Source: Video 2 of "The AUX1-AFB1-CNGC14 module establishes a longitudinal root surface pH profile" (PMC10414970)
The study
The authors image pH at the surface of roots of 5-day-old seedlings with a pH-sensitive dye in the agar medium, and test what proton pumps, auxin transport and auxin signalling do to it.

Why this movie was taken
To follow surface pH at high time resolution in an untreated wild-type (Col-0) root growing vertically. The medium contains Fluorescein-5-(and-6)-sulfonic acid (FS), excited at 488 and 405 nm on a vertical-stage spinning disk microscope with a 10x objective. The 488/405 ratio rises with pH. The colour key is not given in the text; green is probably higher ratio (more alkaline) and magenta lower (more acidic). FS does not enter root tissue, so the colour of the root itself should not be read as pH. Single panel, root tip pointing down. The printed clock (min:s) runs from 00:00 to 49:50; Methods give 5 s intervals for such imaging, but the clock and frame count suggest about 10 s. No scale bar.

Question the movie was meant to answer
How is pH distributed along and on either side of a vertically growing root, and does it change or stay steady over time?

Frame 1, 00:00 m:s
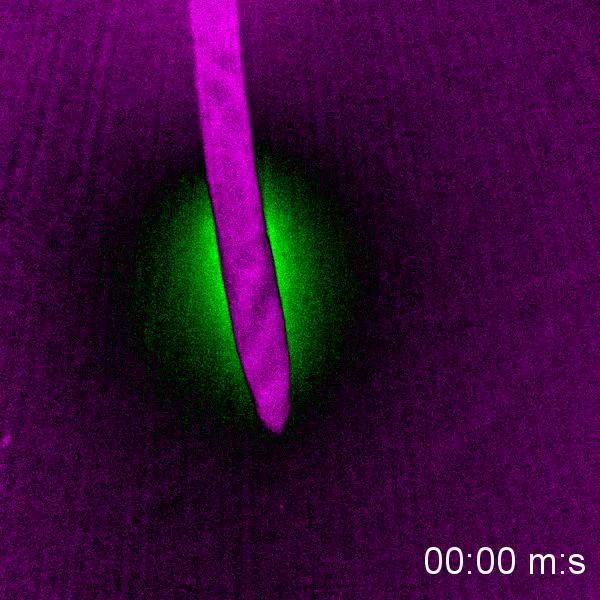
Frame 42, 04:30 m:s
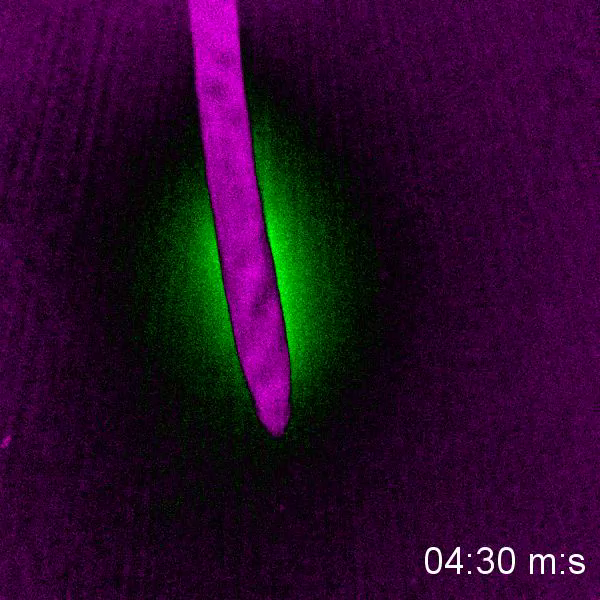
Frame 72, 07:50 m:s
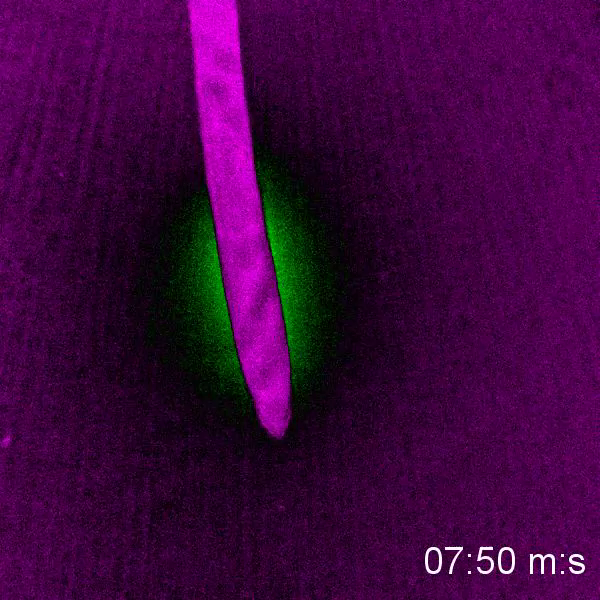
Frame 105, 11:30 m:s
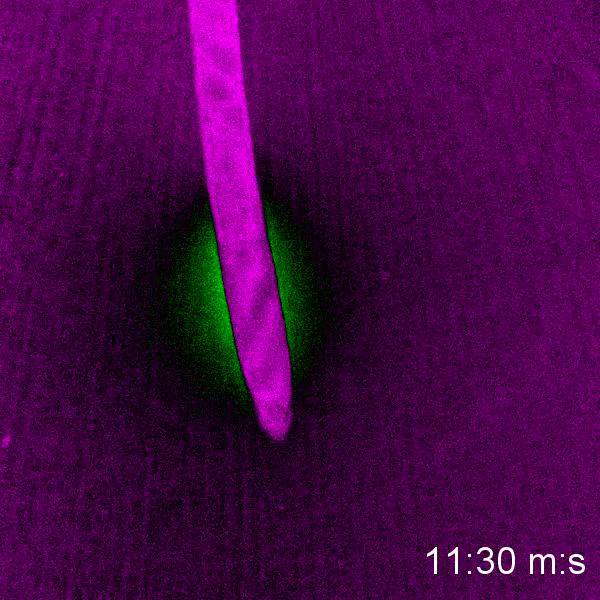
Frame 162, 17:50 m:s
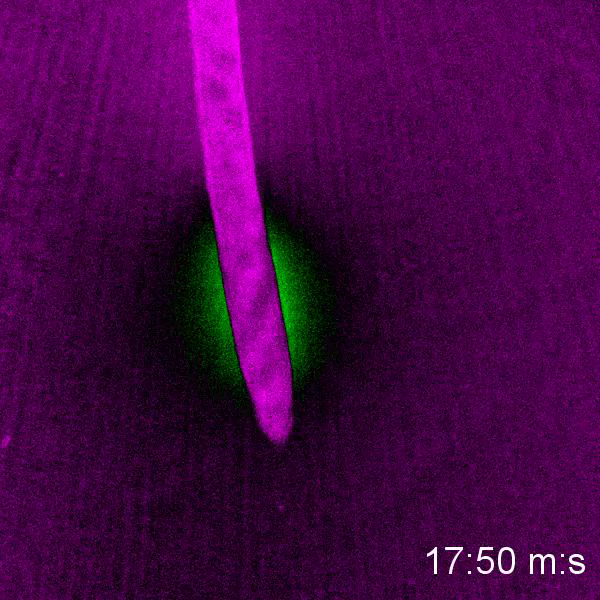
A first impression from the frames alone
An untreated root repeatedly swaps its more alkaline side, and the flanks are not a simple see-saw. The upper flank leads at 04:30, the underside at 11:30, the upper flank at 15:00-20:00, 27:00-28:20 and 32:40-34:00, the underside slightly near 36:30, and the upper flank at 42:40-46:00, ending near balance. One side often recovers while the other is still strong, and both fade together near 41:00. A drift in the whole-field ratio cannot exchange the stronger side. Epidermal cells on each flank probably adjust H+ influx or AHA export partly independently. The movie was taken as an unstimulated baseline, so this variability matters for reading short gravity or auxin experiments.

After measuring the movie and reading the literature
Unstimulated root repeatedly swaps its more alkaline side
Around one undisturbed Arabidopsis root the more alkaline side switched ten times in 50 minutes; this is real and already plotted in the source paper, and the quick changes on the two sides are opposed rather than independent.

Two tests the claim needs could not be run: there is no dead-root or dye-only control, and there is only one long recording. Everything below on the 50-minute pattern concerns one root.

In that root the agar beside the transition zone is more alkaline than its surroundings, and the stronger side keeps changing. The difference between flanks crosses zero ten times in 301 distinct frames, with peaks of about 20-50 grey levels against frame noise of 3.5. Subtracting the far-field offset leaves nine crossings at somewhat different times. Beside mature root and in distant agar the same measurement is nearly flat, and the root centre moves less than a pixel. A lamp, focus or dye drift would move both sides together. I take the swaps as real surface chemistry; the dye also responds to high Ca2+ and K+, so pure pH is inferred. The first reader's list is largely right but missed two lower-flank leads and underrated the one at 36.5 minutes.

The reader suggested partly independent flanks. That is not what dominates. Changes of 3-9 minutes are opposed (r = -0.83), as are those of 9-16 minutes (-0.91); changes slower than 16 minutes are shared (+0.91) and larger, so unfiltered r is +0.32. 'Not a simple see-saw' is therefore right, because a see-saw rides on a shared slow swell. Against this, the fastest band (2-5 minutes) has no raw opposition, and the four 5-minute panels of Video 3 show no clear opposition. Pump export is untested; the paper finds pumps do not simply set this domain.

The difference signal appears near the tip first and shootward later in three of three thirds of the movie, but single flanks disagree in two of six cases, and agar itself delays the signal. A patch rotating round the root would also look like this. Bending could not be tested because tip tracking failed.

In Video 3 one of four panels, cngc14, clearly swaps. Col-0 there depends on where the strip is placed, so it is unresolved.

The source paper already shows the main result. Figure 5e plots left, right and ratio over time as 'root surface pH oscillations', very probably from this recording with sides exchanged. The text speaks of dynamic fluctuations like those of Monshausen et al. 2011 and proposes continuous auxin responses. I also opened Figures 1, 1-supp 1, 4-supp 2 and 5-supp 1, which do not show this recording over time. What remains is a modest description of one root: opposed faster changes, a shared slow one, and a possible shootward delay. Their cause is untested.

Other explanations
1. Flanks adjusting partly independently (first reader): against, r of -0.83 to -0.91 for changes of 3-16 min; for, near-zero raw r at 2-5 min, a nearly one-sided step, and no clear opposition in the 5-min panels. About 15%.
2. AHA export as driver: the paper reports the domain cannot be fully removed by changing pump activity; not tested for the swaps. About 10%.
3. An alkaline patch rotating round the root: predicts the same opposed pattern in one plane; cannot be excluded. About 25%.
4. Dye responding to cations: the paper shows the FS ratio rises with 10 mM CaCl2 and 100 mM KCl, so local Ca2+ or K+ changes could contribute; those doses are large. About 5%.
5. Optical or registration artefact: against, shams and noise. About 3%.
6. Gravity or contact correction of a root leaning about 10 degrees: both flanks take the lead, so not a steady gravity response; contact untested. About 10%.

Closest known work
Nearest opened: PMC10414970 (source), Figure 5e: very probably the same recording and the same side alternation. Left as new: only the split into opposed faster and shared slower parts, and the timing along one root.
PMC8153425 (opened; model of root circumnutation): cites Shabala & Newman 1997 on H+ and Ca2+ flux oscillations correlated with root nutation and ion-flux-linked growth waves round the root (titles only, not opened). Same kind of idea; no surface pH imaging in the passages read.
PMC10468202 (opened; Insight on the source): static zonation, no side alternation in the passages read.
PMC13384898 (opened for keywords): no passage on oscillation or alternation.
Monshausen et al. 2011, Plant J: cited by the source for similar fluctuations; not found in the open search, not opened, so it may already contain the opposed pattern.

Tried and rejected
Link to bending or growth: interior tip tracking failed (no growth for 18 min while the outline moved); sideways velocity against asymmetry gave maximum |r| 0.50 (p 0.24, texture) and 0.60 (p 0.03, outline), so no claim. Root-centre shift of about 0.4 px in step with asymmetry is probably a threshold effect of the halo. A single clean period: power is spread over 12.5, 10, 7.2 and 6.3 min. First root mask leaked and was replaced. My first Col-0 result in Video 3 (no swap) changed with strip placement, so I withdraw it. My earlier wording that the sides are shared beyond 12 min is narrowed: 9-16 min is still opposed.

